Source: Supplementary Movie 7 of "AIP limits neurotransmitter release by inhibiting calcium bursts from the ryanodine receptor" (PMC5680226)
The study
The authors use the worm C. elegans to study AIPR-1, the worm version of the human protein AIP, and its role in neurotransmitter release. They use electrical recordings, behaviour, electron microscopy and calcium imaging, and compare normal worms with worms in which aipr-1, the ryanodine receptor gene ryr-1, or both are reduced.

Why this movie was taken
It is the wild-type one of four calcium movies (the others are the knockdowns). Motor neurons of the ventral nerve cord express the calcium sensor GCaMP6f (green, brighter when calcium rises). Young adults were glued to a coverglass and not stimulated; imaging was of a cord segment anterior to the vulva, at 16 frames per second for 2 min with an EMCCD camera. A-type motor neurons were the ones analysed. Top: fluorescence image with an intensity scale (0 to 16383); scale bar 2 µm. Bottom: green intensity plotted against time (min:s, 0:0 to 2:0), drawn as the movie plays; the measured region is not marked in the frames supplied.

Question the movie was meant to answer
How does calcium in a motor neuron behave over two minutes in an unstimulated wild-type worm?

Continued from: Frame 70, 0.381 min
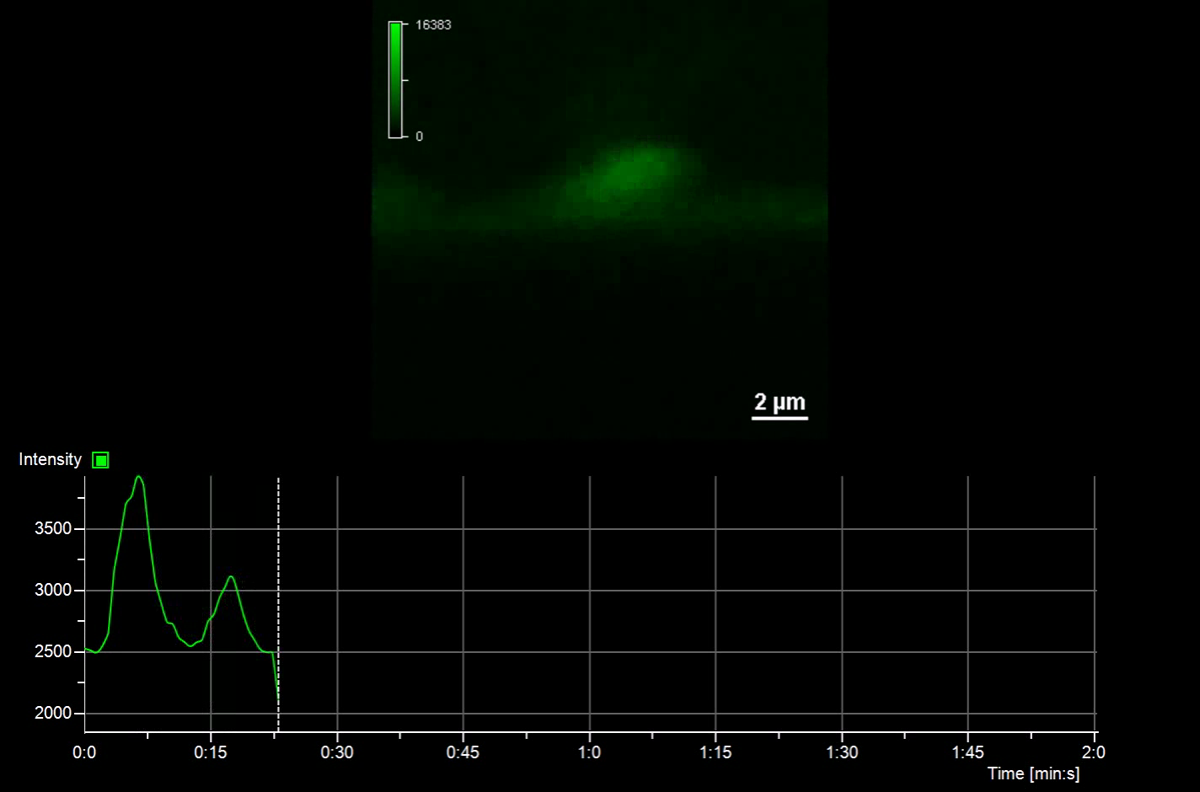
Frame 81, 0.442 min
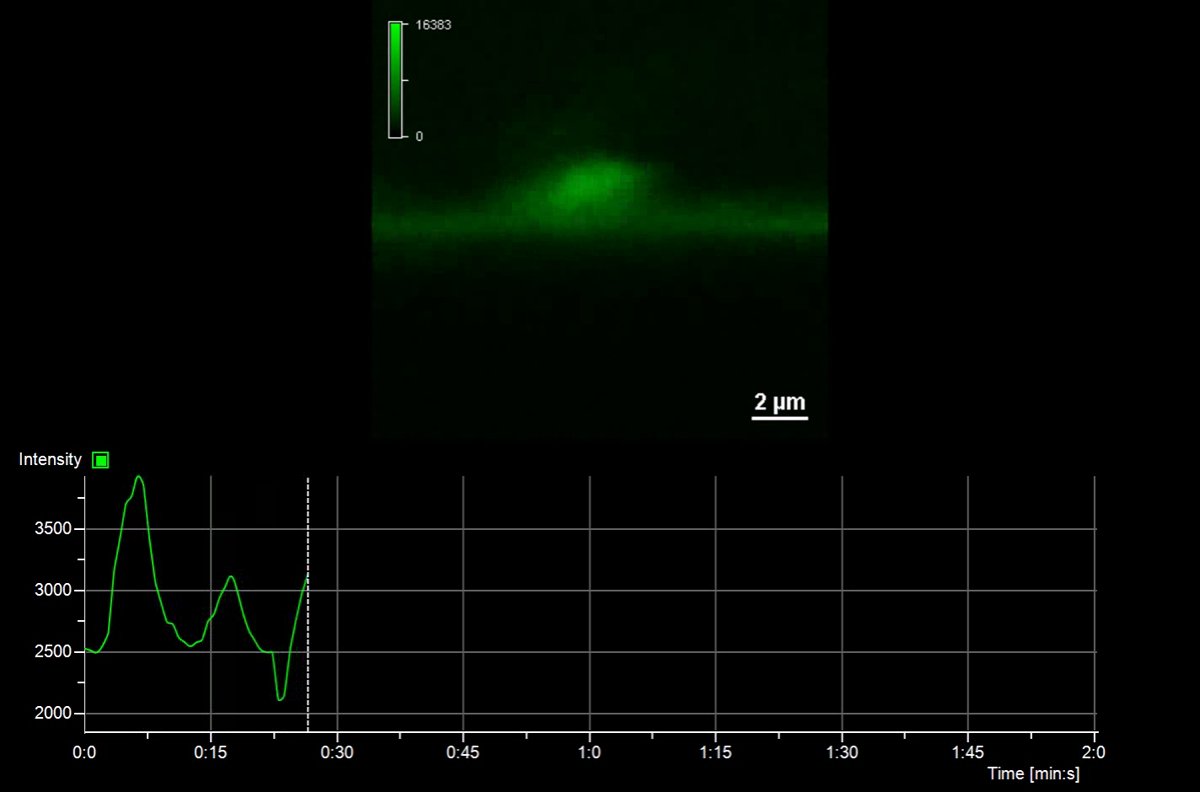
The motor neuron recovers its light and is probably starting a third calcium transient. GCaMP6f signal rebounds from about 2100 to 2500 in about a second, then keeps climbing at nearly 300 units per second to nearly 3100, the height of the second peak. The quick rebound suggests that the plunge was not ordinary clearance. It is not simply the tissue returning, though: soma and cord regain light while the soma is still near its displaced position and at its most slanted. A change of focal depth, the start of calcium entry, or both could lift the signal here.

The climb beyond 2500 is better evidence for calcium entry: the soma core brightens, and the last 350 units or so accompany only a few tenths of a micrometre of slide. Renewed depolarization opening voltage-gated channels would fit, with RYR-1 release possibly adding to it. The cord also sharpens, and its light summed across its width rises even more in proportion than the soma's, so its neurites are probably becoming active too. The trace matches a fixed area that takes in soma and adjoining cord, so the whole 1000-unit rise should not be read as calcium in this soma.

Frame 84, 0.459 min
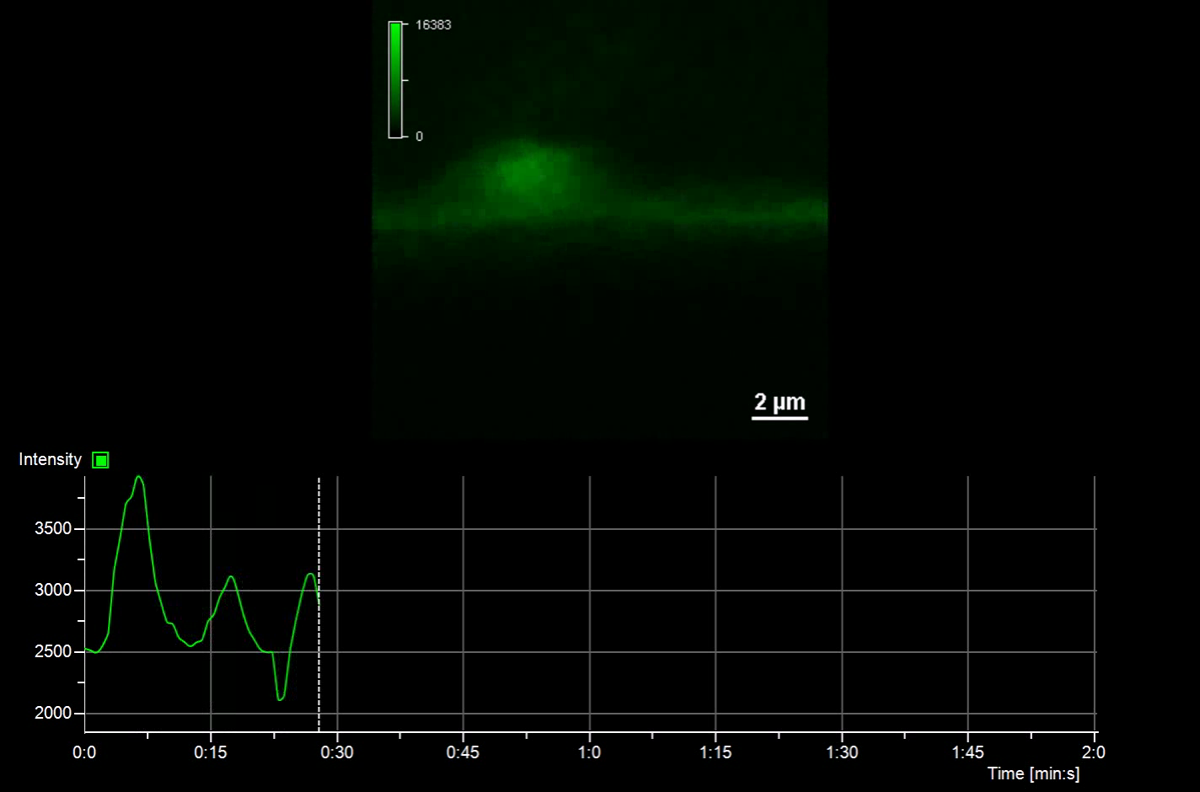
The motor neuron's third calcium rise has probably peaked and begun to fall. GCaMP6f signal levels off just above 3100 near 27 s, then loses roughly 200 units in under a second, a rate similar to the earlier declines. As before, that would fit voltage-gated calcium entry dropping while clearance continues. The trace peak matches the second in height, but the soma itself is more than a tenth dimmer than at that peak while the cord is brighter. Calcium in this cell body therefore probably rose less than last time, with the cord's neurites supplying more of the signal.

The tissue is again pulled, carrying the soma over 2 µm along the cord. More than half of that slide comes while the trace stays level, so displacement alone does not lower the signal. The fall itself, however, coincides with a further shift of about 0.7 µm, a rounder, dimmer soma and a dimmer cord, so defocus may contribute.

The peaks now lie about 11 and 9.5 s apart, a first hint of recurring activity. Rounding has accompanied each fall, which fits coupled muscle and neuron cycles, but also a repeated movement effect.

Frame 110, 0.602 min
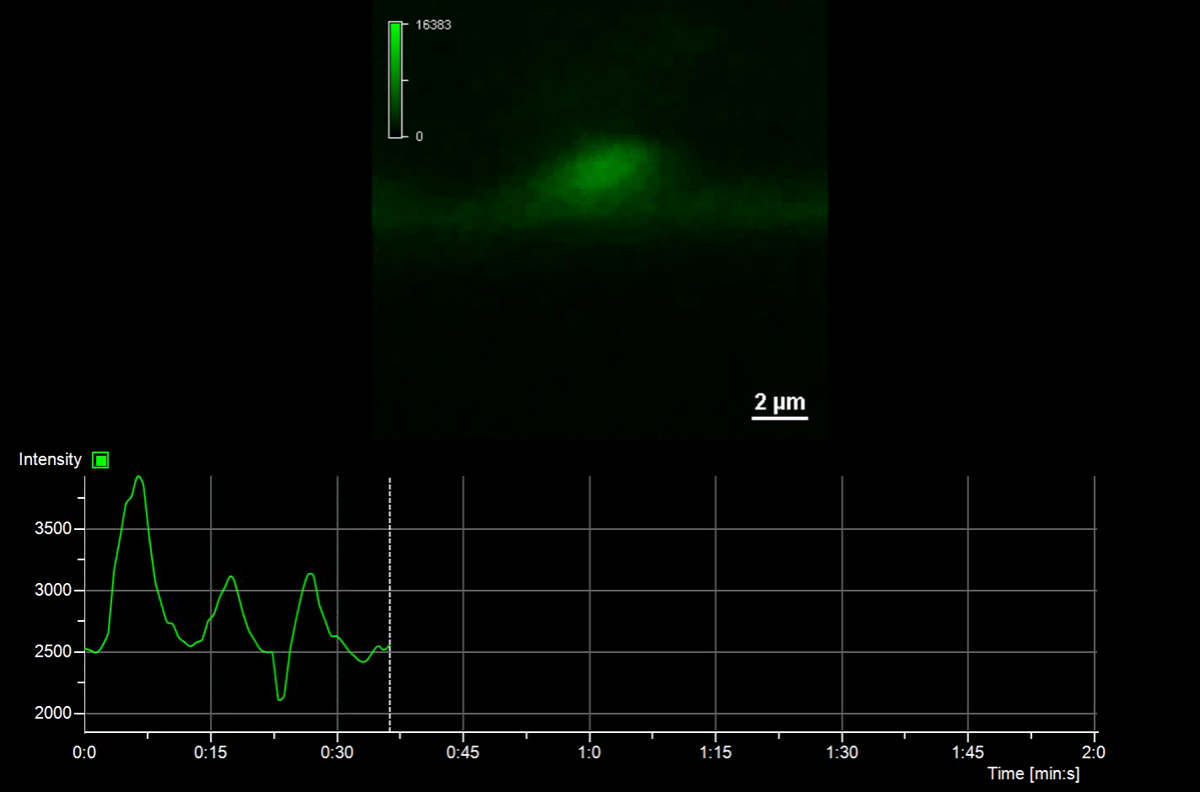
The motor neuron has cleared its third calcium load, and a fourth transient is not yet established. GCaMP6f signal falls quickly to about 2600 by 29.5 s, pauses, then declines slowly to about 2400 near 33 s. This again looks like calcium entry ending while pumps and exchangers remove calcium, more slowly near rest. The soma drifts only about 0.4 µm during the remaining steep fall, though the cord dims and blurs, so defocus may deepen the drop slightly below the starting level.

The later recovery, only 100 to 150 units, is probably mostly movement. Muscle pulls the soma over 1 µm along the cord as it becomes slanted and compact; the trace then hovers near 2550 once the cell settles, even though its core looks brighter. Slanting preceded or accompanied earlier rises, so entry could be starting. But at the earlier spacing a fourth peak would be nearly due, and a signal still near baseline weakens the hint of regular recurrence.

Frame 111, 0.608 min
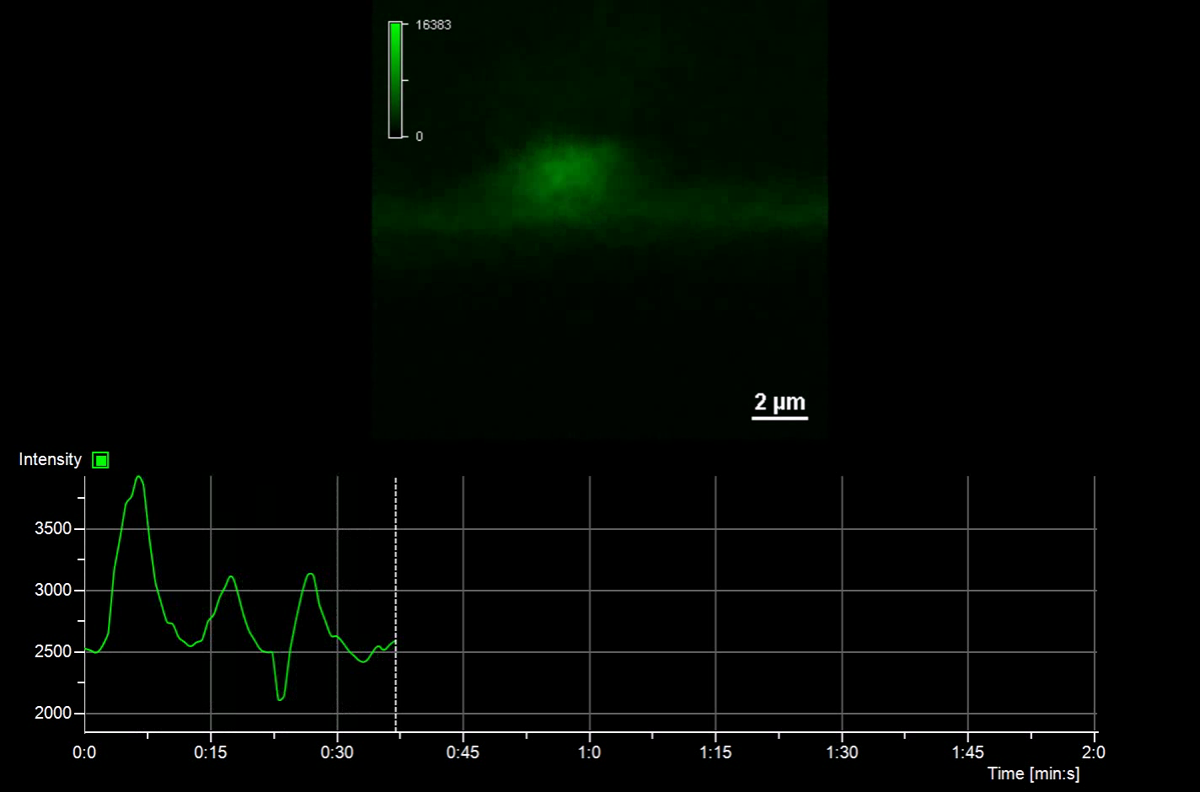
The motor neuron is still close to resting calcium, and this interval does not establish a fourth transient. The GCaMP6f trace edges up by only about 50 units in 0.7 s, to just under 2600, similar in size to the small ups and downs of the last few seconds. A little calcium entry could be beginning, as the first transient also opened with a slow climb, but no steep phase has followed.

Body-wall muscle probably causes the larger change, pulling the soma almost 1.5 µm along the cord and leaving it rounder, blurrier and slightly dimmer at its core. Rounding accompanied each earlier fall, yet here the trace does not fall, so cell shape is a poor guide to calcium and muscle can evidently move this tissue without a clear transient in this neuron. Defocus could be hiding a small rise. About 10 s have now passed since the third peak, close to the earlier spacing, so a weak fourth event is due about now; a change this small can neither confirm nor exclude one.

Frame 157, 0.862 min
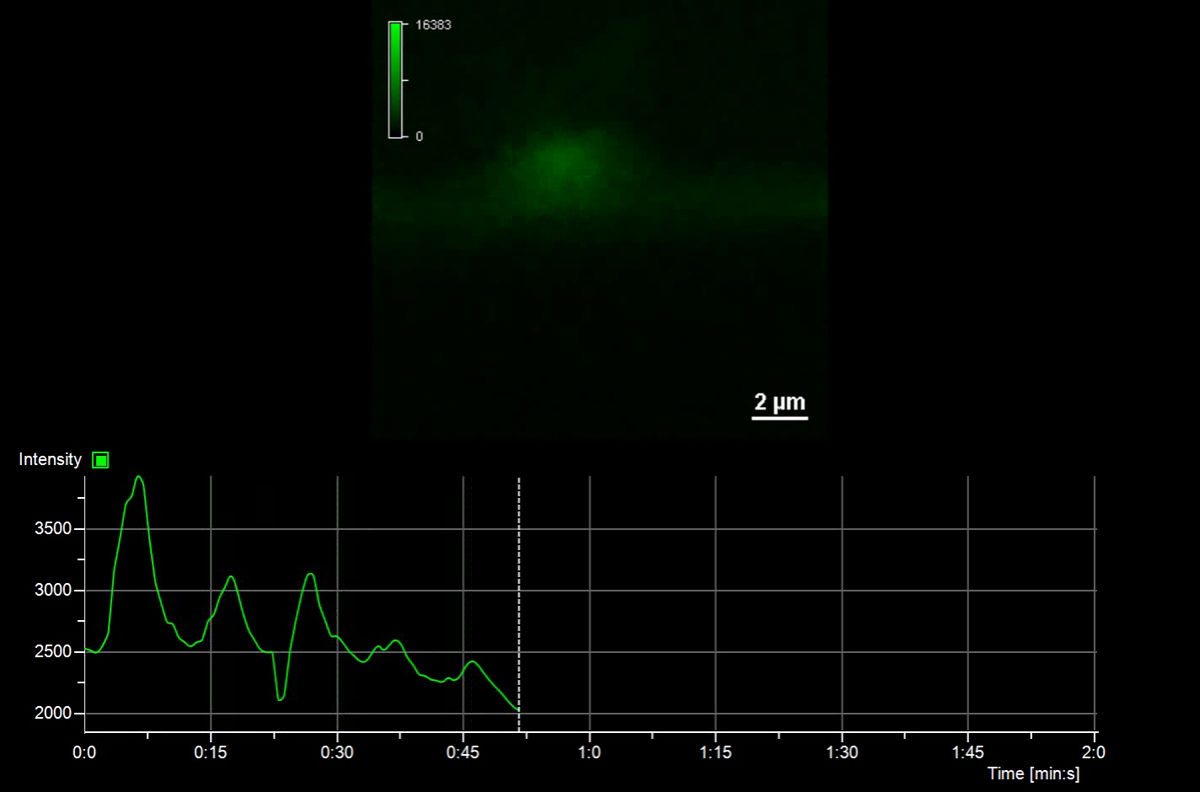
The motor neuron probably produces only two weak calcium events here, then sinks to its lowest signal so far. The small rise at the last frame proves to be a low peak near 2600 at 37 s; the GCaMP6f trace falls to about 2260 by 43 s, bumps to about 2420 near 46 s, then declines to just above 2000. Five peaks now lie about 9 to 11 s apart, which suggests a loose rhythm. Weaker depolarizations opening fewer calcium channels would explain the fading peaks.

Muscle movement may share this cycle. The soma slides about 2 µm and slants around the 46 s bump, then returns and rounds as signal falls, so such a small bump could be movement alone. The final fall does not flatten like earlier clearance, and soma and cord dim and blur together. Defocus, perhaps with bleaching, probably lowers the baseline, so calcium need not have dropped below its starting level.

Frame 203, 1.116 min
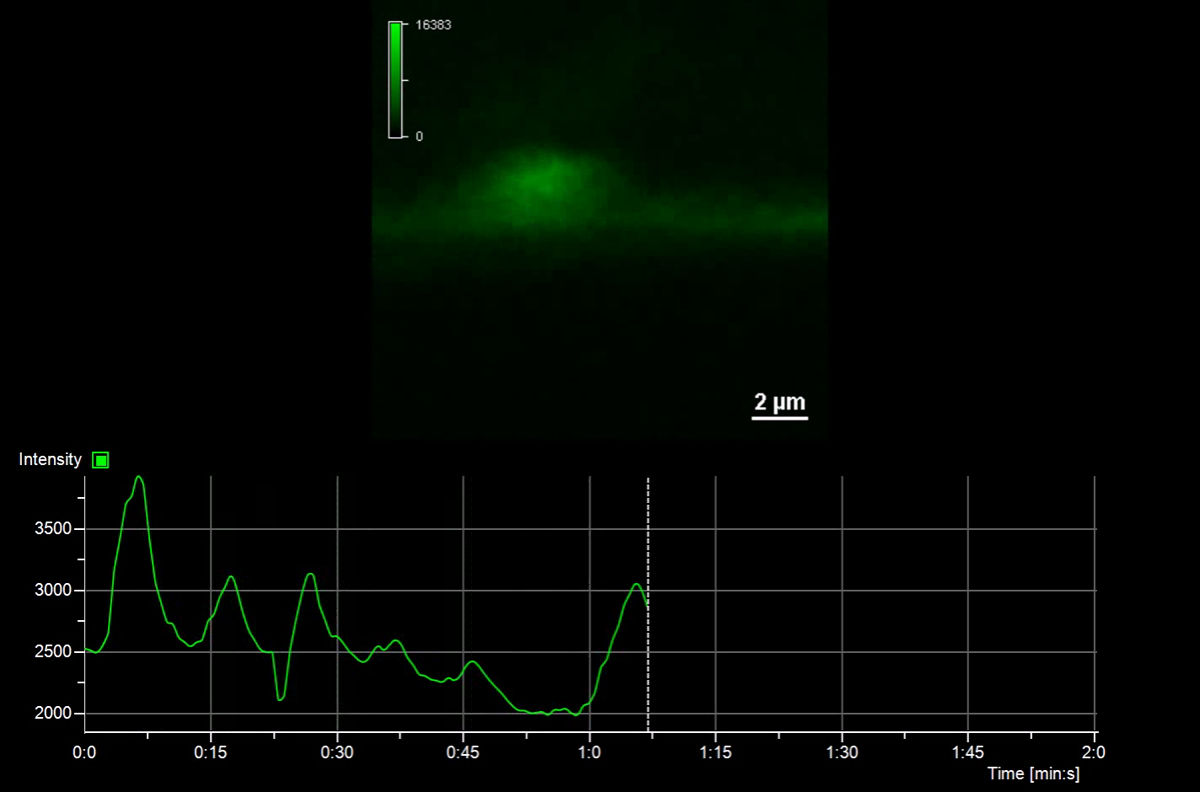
The motor neuron rests for about 8 s, then produces its strongest transient since the first and has probably begun to clear it. The GCaMP6f trace stays near 2000, so the long fall has flattened, though eight seconds is too short to exclude slow bleaching. Signal then climbs from about 59 s to about 3050 at 65.5 s, losing almost 200 units by 67 s. Renewed depolarization opening voltage-gated channels would fit, and a longer rest may have let channels recover or stores refill.

Near 56 s, when a peak was due, the soma slides over 1 µm and slants. Its core looks brighter, yet the trace and the soma's summed light barely change, so slanting can concentrate the light without a calcium rise. Muscle may therefore have completed a cycle without a detectable transient here; the 19.5 s gap is about two cycles. The new rise opens with another slide of about 1.5 µm and the strongest slant in this interval, but now the soma's summed light grows by about 60%, which favours real calcium entry. The cord sharpens too, and its summed light rises at least as much in proportion, so neurite activity along the cord probably contributes. The early fall coincides with further sliding and rounding.

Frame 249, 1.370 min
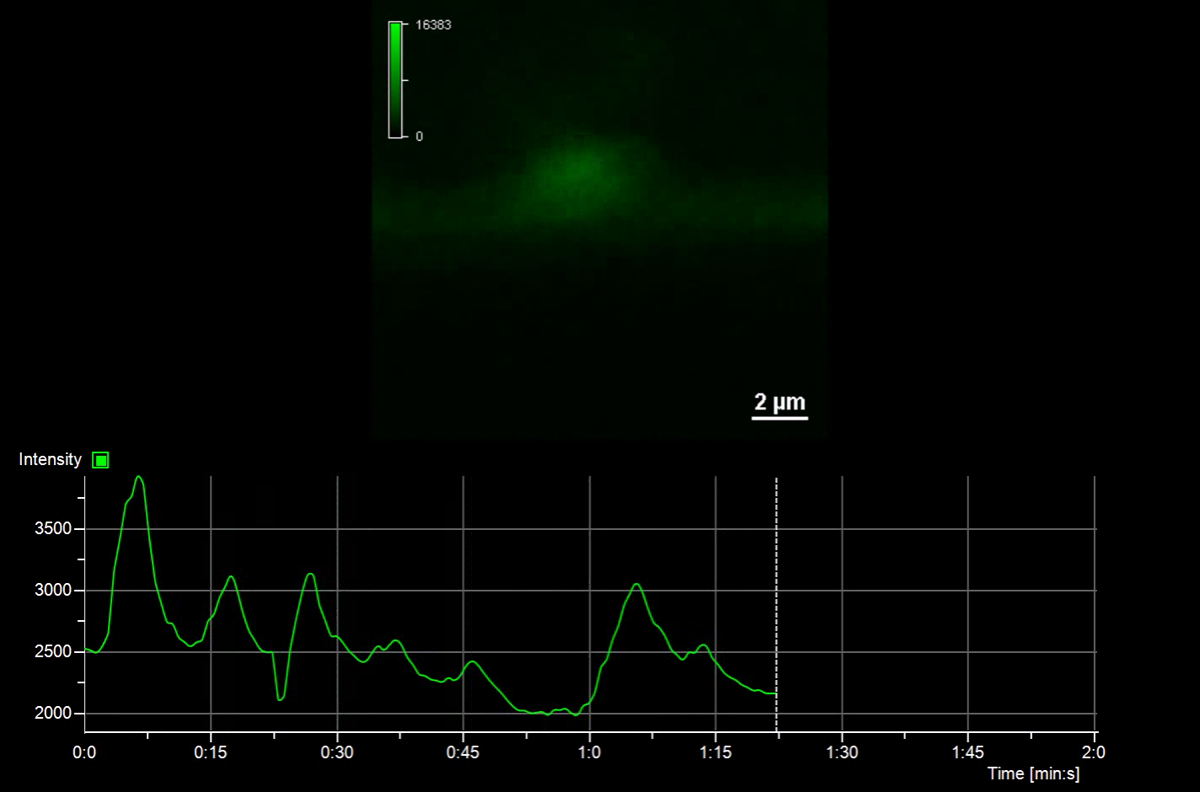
The motor neuron clears most of its latest calcium load and probably adds one weak event on the way down. GCaMP6f signal takes about 4 s to lose half of its rise above the recent floor near 2000. The earlier transients seemed quicker, halving in 1.5 to 2 s, but they were measured from a level near 2500; counted from the same floor, the second and third also took about 3.5 to 4 s. Pumps and exchangers therefore need not have slowed, and this decline does not require RYR-1 release outlasting the depolarization. The soma drifts about 1 µm and the cord blurs as signal falls, so the exact rate remains uncertain.

Signal bottoms near 2450 at 71 s, bumps by about 100 at 73.5 s, then falls and flattens near 2150 by 82 s. The bump follows the peak by about 8 s, close to earlier spacing, so a weak cycle may have returned. Yet the soma slides about 1 µm and slants around then, and rounds as it slides back, much as at the 46 s bump, so movement could account for it. The neuron now looks near rest, slightly above its earlier floor.

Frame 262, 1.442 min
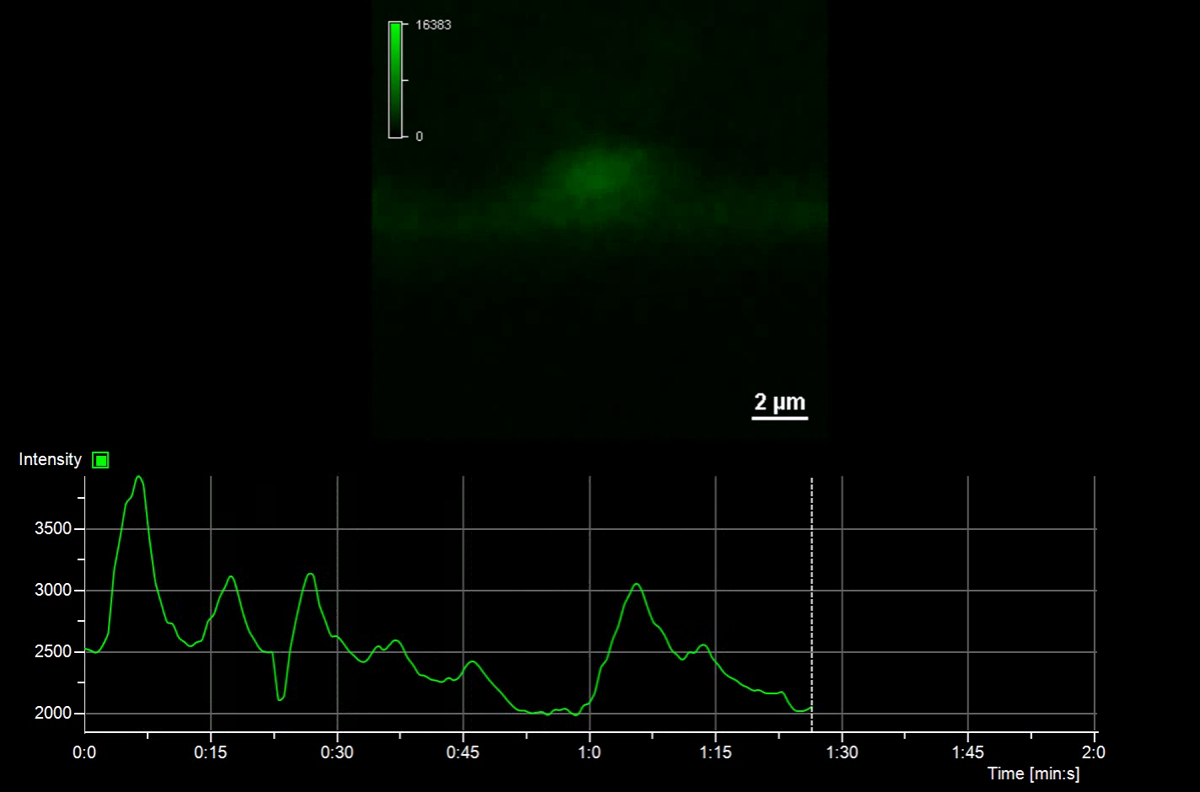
The motor neuron settles back to its lowest level without a clear new transient. The GCaMP6f trace holds near 2160 until 83 s, drops to about 2010 within roughly 1.5 s, then flattens at almost the same floor as before the 65.5 s peak. Reaching that floor again suggests it is close to the neuron's resting signal. A small residual calcium entry may have held the plateau just above it and then stopped, letting pumps and exchangers finish clearance. Yet the abrupt start from a flat level is unlike the earlier tails, and the soma slides about 0.5 µm, rounds and dims as the cord softens, so defocus may explain much of the drop.

At the end, muscle probably pulls the soma almost 1 µm back along the cord. It slants and its core brightens, but the trace gains only about 30 units and slanting alone can brighten the core, so renewed entry is not established. A peak about 9 to 11 s after the 73.5 s bump would have been due about now, so this may be another skipped or very weak cycle.

